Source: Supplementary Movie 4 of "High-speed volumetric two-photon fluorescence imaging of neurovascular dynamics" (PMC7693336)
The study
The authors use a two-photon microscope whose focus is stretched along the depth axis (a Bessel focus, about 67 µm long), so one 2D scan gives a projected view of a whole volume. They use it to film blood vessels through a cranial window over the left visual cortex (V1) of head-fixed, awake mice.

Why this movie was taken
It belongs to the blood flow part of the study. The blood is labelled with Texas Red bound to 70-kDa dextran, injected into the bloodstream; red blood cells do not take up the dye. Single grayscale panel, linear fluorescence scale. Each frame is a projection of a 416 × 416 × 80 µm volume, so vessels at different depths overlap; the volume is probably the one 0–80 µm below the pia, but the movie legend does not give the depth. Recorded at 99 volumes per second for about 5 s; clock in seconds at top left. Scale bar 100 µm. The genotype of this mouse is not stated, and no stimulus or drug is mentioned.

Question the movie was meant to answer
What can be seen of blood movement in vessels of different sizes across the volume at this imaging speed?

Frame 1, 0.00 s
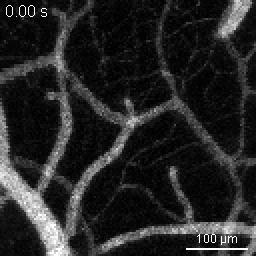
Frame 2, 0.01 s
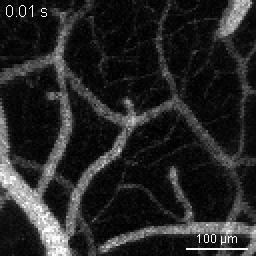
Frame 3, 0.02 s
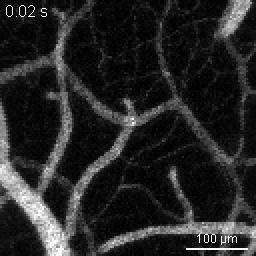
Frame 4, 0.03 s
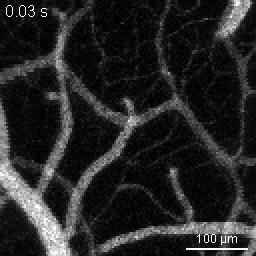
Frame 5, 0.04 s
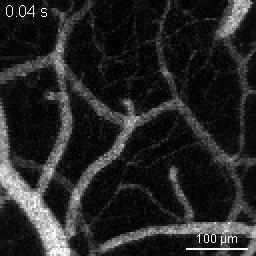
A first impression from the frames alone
Two venous trees may cross here without joining. Flow patterns pass from the right-hand diagonal through the central junction, along the linking diagonal and out at the far left, but hardly enter either trunk branch. The frames add a second clue: this whole path has similar, dimmer plasma signal, while the two trunk branches are brighter. The central and upper-left junctions look brighter than the vessels meeting there, as summed overlap in depth would give; the right-hand junction, where vessels seem truly to merge, lacks such an excess. The movie may therefore contain two drainage territories overlaid. Parallel streams that share a junction without mixing remain possible, and an upturned vessel would also brighten a junction.

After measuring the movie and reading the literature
Surface vessels cross deeper veins without visible joining
In this flattened view of a mouse's brain vessels, a dim set of surface vessels passes over brighter, slightly deeper veins and only seems to join them, as the paper's own depth-coloured map of the same field already shows.

The movie flattens 80 um of cortex into one image, so vessels passing over one another can look joined. The first reader suspected that a dim path, from the right-hand diagonal through the centre to the far left, only crosses two brighter trunks. Within this field that is supported, and the paper already plots it.

What weakens the movie evidence comes first. Brightness, the reader's second clue, does not decide the matter: the peak over the brightest arm is 1.06-1.49 at five crossings and 1.07-1.29 at three real mergers, and the authors themselves warn against ranking vessels by brightness. The flow test is imperfect too. It recognised four of five real mergers and missed the top vessel joining at the right. Silence at a turn is therefore evidence, not proof.

Flow patterns nevertheless favour crossing. Dark cells and bright plasma keep their pattern for a frame, so they can be followed across a junction. Nine of ten vessel passages at five crossings run straight through, including the dim path at the centre (r=0.166) and upper left (r=0.126), and both trunks past it (r=0.093 and 0.096). The tenth, the bottom vessel, could not be read. None of seven readable turns from one set to the other was significant, although three were only weakly null, at p=0.09-0.15.

The deciding test, a depth stack, is Fig. 5b. In the same field the dim path is dark blue and both trunks are cyan, roughly 20 um deeper by eye, with arrows up-left on the path and downward on the trunks. Colours differ at all five crossings, least clearly at the bottom one. I could not measure the raw stack.

What the upper vessels are is inferred. Five tributaries run inward and one outlet is seen, which fits a vein; no marker confirms it. The paper calls dark-blue vessels dural in another field but says this volume starts at the pia, so dural is likely rather than shown. Whether the two sets meet beyond the frame or through capillaries is untested, so separate drainage territories remain a guess. The evidence is one field in one mouse; Movie 1 shows a similar arrangement by colour only.

Dural and pial vessels in one field have been imaged before. What remains new is a set of counts that agrees with the authors' map. The lesson is practical: a junction in a projection may not be one.

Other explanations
1. Shared lumens with parallel unmixed streams. For: three weakly null turns (p 0.09-0.15), and the test missed one real join in five. Against: different depth colours, 9 of 10 straight passages. ~3%.
2. The upturned stub alone makes the bright central spot. For: it feeds trunk 2 (r=0.093) and vertical vessels look bright; central is the brightest crossing (1.49), so the stub may add. Against: overlap of the depth-separated vessels is visible in Fig. 5b, and the peak is ~20 px from the stub's upturned end. ~10% as main cause of the spot; does not affect the crossing.
3. Upper set arterial. Against: 5 of 5 tributaries run inward. No marker. ~8%.
4. Upper set pial, not dural. For: volume said to start at the pia. Against: the paper's dark-blue convention, Movie 1. ~25%.
5. Noise or display artefact. Against: surrogates, reversed-time nulls on the main paths, independent stack. <1%.

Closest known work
Nearest: PMC7693336 (source, opened): same field, depths and flow directions. Left as new: only the correlation counts across crossings, a check and not a finding.
PMC4181491 (opened, short abstract): dural and pial vessels imaged together in awake mice; same two-layer anatomy, but diameters, not flow routes.
PMC5173245 (opened, passages): Bessel stereomicroscopy; depth lost in projection and overlap causes errors; not this vessel test.
PMC13328388 and PMC11931294 (abstracts only, not opened): orthogonal projections against overlap; meningeal versus cortical veins.

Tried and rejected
- Brightness addition as proof: withdrawn. My earlier comparison used one true merger (right junction); with three mergers the ranges overlap.
- First cross-junction test with wide bins: weak for trunk 1 through its own crossing and null for the top-vessel join.
- Leak injection: poorly calibrated.
- Bottom vessel flow: unreadable.
- Lag 2-3 speeds: shift at the search limit in fast vessels.
- Two stray reversed or forward values, p=0.065 and 0.07, run against the vessels' measured directions and are not used.
- Upper vessel->far left (p=0.000) shares image area with trunk 1; trunk 1->far left is null, so it is probably real but less clean.
- Flow-volume balance: widths too coarse at 3.25 um pixels.

